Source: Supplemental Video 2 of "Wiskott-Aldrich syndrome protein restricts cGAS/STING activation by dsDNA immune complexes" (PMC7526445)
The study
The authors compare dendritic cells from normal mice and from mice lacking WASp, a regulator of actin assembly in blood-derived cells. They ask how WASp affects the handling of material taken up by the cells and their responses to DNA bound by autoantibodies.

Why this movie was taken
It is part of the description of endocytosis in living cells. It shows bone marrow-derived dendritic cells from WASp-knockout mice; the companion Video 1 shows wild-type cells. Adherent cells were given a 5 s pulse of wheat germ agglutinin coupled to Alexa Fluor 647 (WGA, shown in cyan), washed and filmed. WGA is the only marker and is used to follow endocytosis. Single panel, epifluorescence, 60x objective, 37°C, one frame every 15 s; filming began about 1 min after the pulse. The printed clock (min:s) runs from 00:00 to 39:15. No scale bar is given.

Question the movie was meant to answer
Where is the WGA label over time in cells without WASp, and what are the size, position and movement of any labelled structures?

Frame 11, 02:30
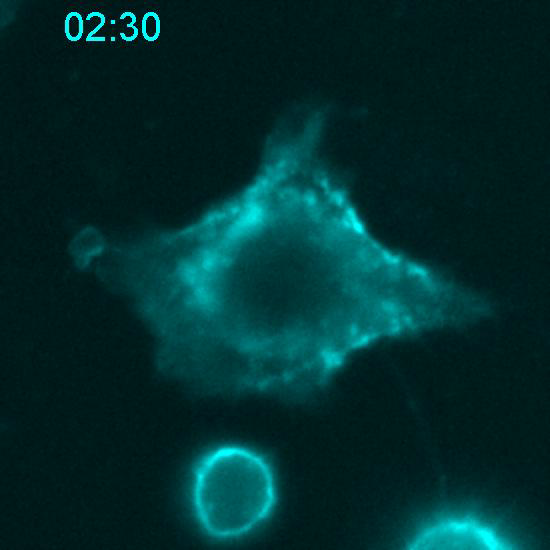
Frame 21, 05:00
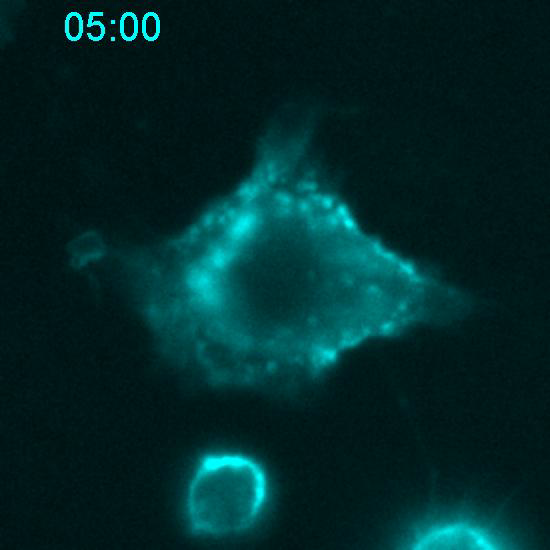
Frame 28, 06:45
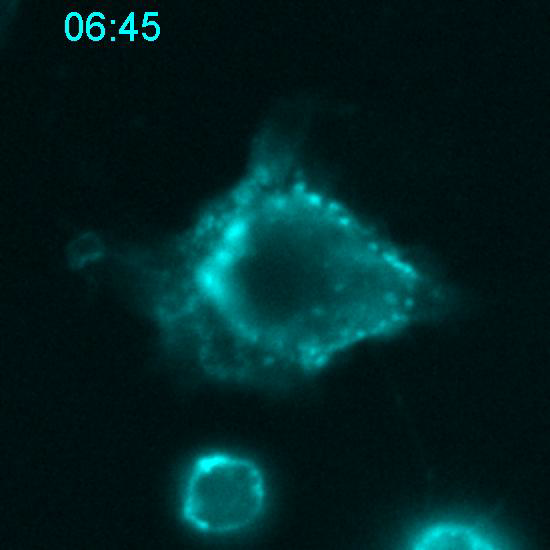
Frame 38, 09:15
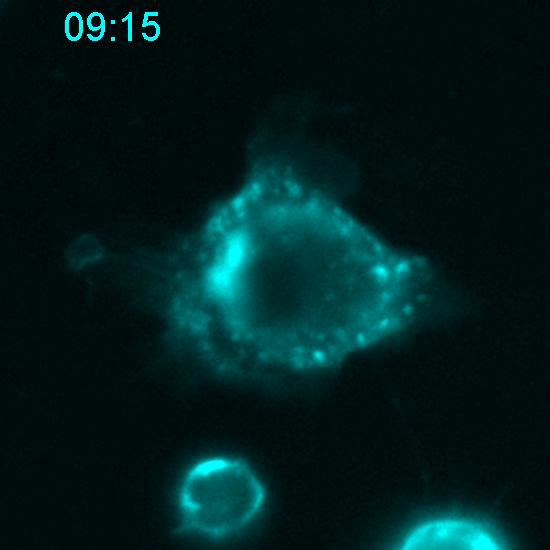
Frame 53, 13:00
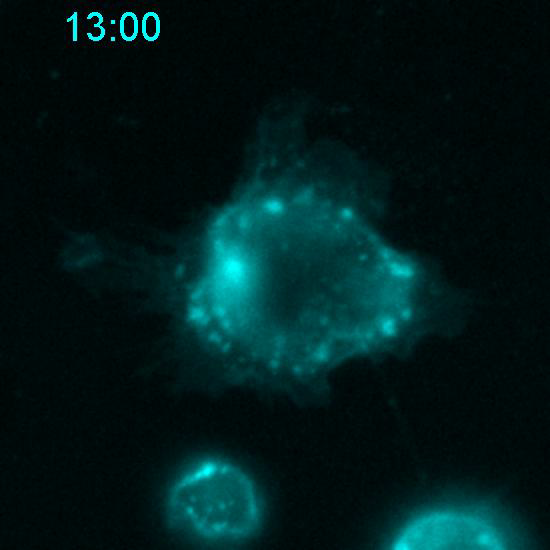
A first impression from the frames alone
The marginal clusters could partly be surface-connected WGA patches swept to the cell body, rather than endosomes. Seen: label on the protrusions fades in the first minutes, puncta collect where the thick body meets the thin sheets, and later lamellae carry little label. Established: multivalent lectins crosslink surface glycoproteins, and crosslinked patches can be carried rearward by cortical flow. The neighbouring small round cell visibly forms a cap. The notes apply capping to that cell, but for the spread cell they invoke surface folds mainly early on. Inference: some persistent marginal clusters may be caps or deep surface-connected invaginations that failed to pinch off, which would fit a role for WASp-driven actin in scission. Some ring vesicles and inward-moving puncta argue that not all of the label is at the surface.

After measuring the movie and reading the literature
Surface label drifts inward before bright clusters form
In the one spread dendritic cell without WASp that was filmed, a dye that binds cell-surface sugars moved from the cell's arms to the edge of the cell body in about ten minutes and one such patch could be followed into a lasting bright cluster, but the movie cannot show whether any cluster is still open to the outside, and several later look like ordinary swollen vesicles.

The test that would decide this finding, whether the clusters can be reached from outside, was not part of the assay: WGA is the only marker, with no quencher, sugar or acid wash. So the observation can be judged, the surface connection cannot.

The observation holds in the one spread knockout cell. The outer share of label falls from 0.381 to 0.199 in 10.75 min while total label drops 9%, so label is mostly moved rather than lost. A focus step (44/45) and a gain step (101/102) are real but too small or too late to explain it. When thin sheets spread again they do not regain the early brightness.

The movement is partly directed. Over frames 1-44, 81 bright track segments have a median inward speed of 0.88 px/min, or 1.42 after removing whole-cell translation. Three sectors move in; the top one does not, and sideways drift is as large, so this is no clean radial sweep. A weak inward drift continues to the end. On the right, one bright ridge present from the start slides in, condenses into two blobs, fuses and feeds the bar that lasts to the end. That is one lineage, followed by eye. The small round neighbour (1 of 1) forms a rim cap by about 4 min and carries interior label later.

That the early label is on the surface is inferred from timing and from its ridge shape. That cortical flow moves it is untested, as actin was not imaged; protrusion retraction contributes.

The late clusters look mainly like endosomes: round units, fusion, and two ring-shaped bodies on the left margin, one visible from about frame 94-112 to the end. The paper's enlarged EEA1 endosomes and EM vacuoles in knockout cells fit. A deep open pocket could also look like a ring, so the reader's idea stays possible for a minority.

The effect cannot be assigned to WASp. In the one wild-type cell, puncta drift inward at a similar speed, although outer label shows no net loss by frame 44 and no ring of large clusters forms. There is one cell per genotype, of different shape and brightness.

The paper prints frames of this movie (Fig. S4C) and calls the structures large, poorly motile vesicles; a search of its text found no discussion of surface patches. Receptor clusters in B cells and surface-open macrophage compartments are known relatives. I commit to surface gathering followed by uptake at the margin in this cell. The use is a caution: some early 'vesicles' may be surface label, and a wash is needed before counting them.

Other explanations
A. A real share of late clusters remains surface-connected (caps or unpinched pockets). For: 1 continuous lineage, clusters stay at the margin, weak inward drift continues, no wash. Against: rounded ring bodies, fusion; BSA uptake reported similar in both genotypes (different cargo). About 20%.
B. Early uptake in the protrusions and inward transport of vesicles, no surface sweep. For: wild-type puncta drift inward at similar speed; small dots in late lamellae persist away from the margin. Against: broad ridges and edges move before discrete dots exist. About 20%.
C. Shape change only: retracting protrusions thicken the body. Certainly contributes (right protrusion withdraws), and translation/rotation of the cell adds to track motion. Against as sole cause: later sheets re-spread without regaining label. About 10%.
D. Focus, gain, saturation or bleaching artefact: real but too small or wrongly timed. Under 5%.
E. WASp-specific effect: one cell per genotype, different brightness and shape, and inward drift is shared. Not testable.

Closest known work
Nearest opened: PMC7526445 itself: same movie read as endosomes; the surface alternative was not found in the passages read.
PMC3818172 (opened at passages): in B cells crosslinked receptors coalesce into a central surface cluster as the cell contracts; N-WASP loss blocks merger and internalisation, and WASP-knockout B cells also internalise less. Same: surface clusters, contraction, uptake, WASP family. Differs: antigen receptor, B cell, N-WASP dominant.
PMC4919869 (opened at passages): apparently internal macrophage compartments are connected to the plasma membrane. Differs: HIV-infected human cells, no lectin or WASp.
PMC11430300 (opened at passages): WGA pulse-chase EM finds large WGA-positive endosomes near the surface; supports ordinary uptake.
PMC2738782 (opened at passages): review; WASp-knockout DCs take up soluble antigen normally, phagocytosis defective.
PMC10715734 (abstract only): N-WASP actin foci move centripetally and compact receptor clusters.
Lectin capping by rearward flow is established knowledge; my searches (24, 26, 27, 29) returned no primary paper for it.
Left as new: only the timing and lineage description in one WASp-null dendritic cell, and the caution it implies for this assay.

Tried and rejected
Focus step, gain step, bleaching as the cause of the fade: rejected by size and timing. My first statement that the inward drift stops after frame 44 is withdrawn: with translation removed, both later intervals lie just below zero. Pure radial sweep: not supported, tangential drift is equal in frames 1-44 and the top sector does not move inward. Genotype difference in inward drift: not supported. Wild-type lamella/interior ratio (0.38-0.92) follows spreading and is not comparable. Wild-type outer share depends on threshold (0.373, 0.416 or 0.444 at frame 1) and rises before falling back. Automatic ring search and the first ring profile failed and are not used. Static specks on the glass contaminate distant tracks; only bright tracks at 80-200 px were summarised.

